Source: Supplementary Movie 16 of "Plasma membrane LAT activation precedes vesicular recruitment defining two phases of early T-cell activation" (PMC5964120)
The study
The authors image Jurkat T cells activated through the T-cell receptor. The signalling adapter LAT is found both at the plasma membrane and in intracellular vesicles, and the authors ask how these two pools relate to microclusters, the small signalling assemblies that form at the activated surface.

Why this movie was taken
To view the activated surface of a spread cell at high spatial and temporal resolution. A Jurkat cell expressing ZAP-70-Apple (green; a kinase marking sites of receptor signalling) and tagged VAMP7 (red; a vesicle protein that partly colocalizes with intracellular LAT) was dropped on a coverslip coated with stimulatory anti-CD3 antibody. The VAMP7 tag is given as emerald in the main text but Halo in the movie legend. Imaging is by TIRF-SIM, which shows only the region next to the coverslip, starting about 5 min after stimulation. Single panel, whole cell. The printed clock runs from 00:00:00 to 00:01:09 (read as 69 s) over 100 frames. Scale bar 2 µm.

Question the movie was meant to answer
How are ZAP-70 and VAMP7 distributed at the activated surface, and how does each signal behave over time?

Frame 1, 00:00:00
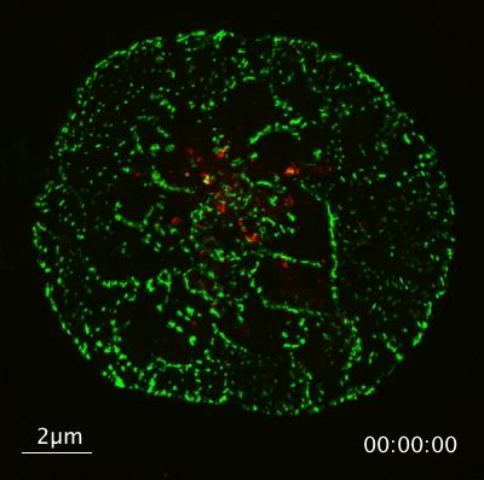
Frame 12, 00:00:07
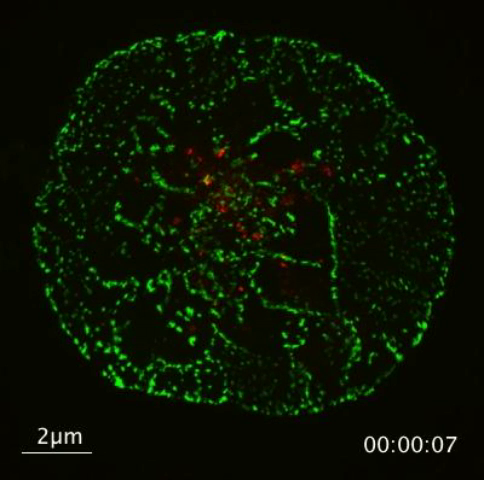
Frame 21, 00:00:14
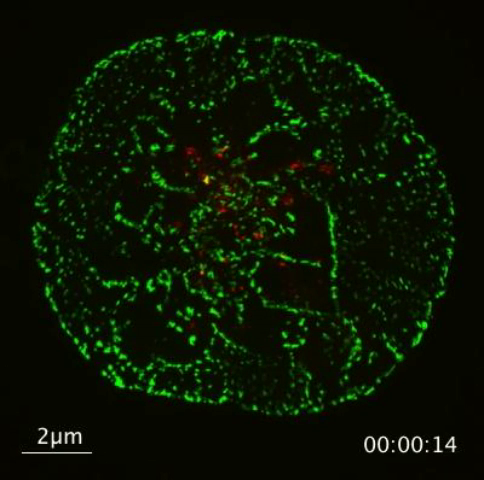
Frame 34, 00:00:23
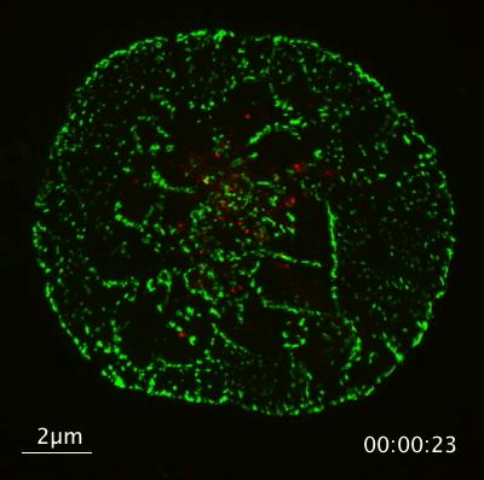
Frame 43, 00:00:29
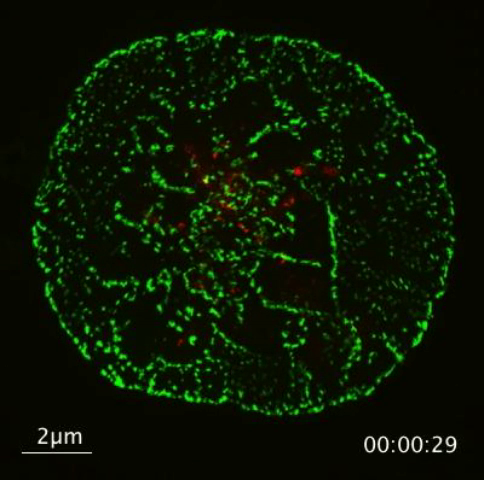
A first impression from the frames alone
ZAP-70 puncta at the rim consolidate into a nearly continuous band although the edge has almost stopped advancing. At the start the rim is a row of separate ZAP-70 puncta. By about 50 s many have joined into a thick ribbon, and by 68 s much of the margin is a band, while interior strands can be matched almost unchanged. The notes measure the rim/interior ratio rising steadily to nearly 1.5 times its start. Engagement at an edge is usually linked to spreading, but here recruitment continues after spreading has stalled. Possible causes are new receptor engagement, inward-flowing puncta stacking at a barrier, an edge fold, or flattening of the margin into the TIRF field.

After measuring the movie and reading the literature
ZAP-70 fills in a nearly stalled cell rim
In the one T cell filmed with this marker, the signal of the kinase ZAP-70 nearly doubled within about a minute in a very thin strip around the margin, filling gaps between spots that mostly stayed in place, while the edge moved by no more than about 60 nanometres; whether more kinase was recruited or the margin merely came closer to the glass is untested.

What is untested comes first. This is one cell. No other movie opened (0 of 5) shows ZAP-70 at a margin, and there is no membrane or receptor channel, so neither generality nor cause could be tested.

What is seen is clear. A Jurkat cell spread on immobilised anti-CD3 carries ZAP-70 as a row of puncta at its rim. Over 69 s the signal in the outermost strip nearly doubles, 42 to 81 grey levels above background, while tissue-flat interior signal 15-40 px in stays at 19. Integrated rim signal doubles and the interior total rises 8%; bright interior objects lose 3-10% depending on how they are chosen. Bleaching, drift and saturation do not explain the rise. It occurs in 12 of 12 sectors, not only the lower rim.

The edge has nearly, not entirely, stopped. Seven of 12 sectors moved at most 20 nm and still gained 1.8 to 2.95 times; five advanced 35-57 nm, and part of their gain is that advance.

The rim fills rather than consolidates. Of 101 initial peaks 77 are matched at the end, against 46% by chance, and the count falls only to 94; a few local merges remain possible. Kymographs show signal brightening or appearing in place. Just inside the rim there is no net inward movement, in a test that recovered an injected shift. The amount added is similar at gaps and bright puncta, so stacking of inward-flowing puncta is unlikely.

Two explanations remain close. New receptor engagement with ZAP-70 recruitment, as the margin settles on the antibody, is slightly favoured (about 0.45). Flattening, thickening or folding of the margin in the evanescent field is about 0.37. Patchiness of the gain leans to the first; its independence of existing puncta, and the weak agreement between halves of the movie (r=0.26), do not. The first reader listed both, so the interpretation is only partly supported.

Grb2 movies show no such band, but it is a different molecule and those cells bleach or spread.

The source paper calls ZAP-70 a stable marker and shows one punctate frame of this cell; the rim change is not in the text or figure seen. Peripheral ZAP70 recruitment in spreading Jurkat cells is known (PMC6336795). What is left is a single-cell variant, gap filling at a nearly stationary edge. The vesicle conclusions, which concern the stable interior, are unaffected.

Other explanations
(1) Margin flattening, thickening or fold in the evanescent field, with no extra recruitment: about 0.37. Fits the uniform additive gain, narrow strip and slight outward creep; needs a membrane dye. Red channel is unusable because it follows green and blue as display leak. (2) Inward-flowing puncta stacking, or puncta merging: about 0.05. Against: no net displacement, no loss next to the rim, 101 to 94 peaks. Single merges among the unmatched 24 of 101 peaks are not excluded. (3) Outward transport from the interior: about 0.03; no interior depletion, no lanes in kymographs. (4) Bleaching, display rescaling, focus or drift: about 0.05; drift at most 0.4 px, interior within about 10%, all sectors gain. (5) SIM reconstruction artefact at the edge: about 0.05; cannot be checked without raw data.

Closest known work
PMC6336795 (passages opened) is nearest: same type of cell and imaging; activation is sustained by continued microcluster formation at the periphery of the spreading cell, with ZAP70 joining new peripheral TCR clusters after a delay and mostly immobile clusters. Same: in-place peripheral ZAP70. Left as new: gap filling into a band at an edge that has nearly stopped, in one cell. PMC12936205 (passages opened): outward microcluster movement on actin waves in primary T cells, missing in Jurkat; weakens outward transport here. PMC7870797 (passages opened): review, signalling starts at the synapse periphery; no rim band seen. PMC2173577 and PMC1626533: tried, not available, and could hold a closer match. PMC8587899: abstract opening only, not opened; synapse topography.

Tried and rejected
Interior bleaching as the sole cause; saturation; drift; wholesale sliding, stacking or merging of puncta; a lower-rim-only effect. Tried without a usable answer: red channel as membrane proxy; Grb2 and LAT movies as replicates. First motion test failed on a library argument and was rerun with an injected-shift control. One Movie 2 mask (frame 473) failed and is ignored.

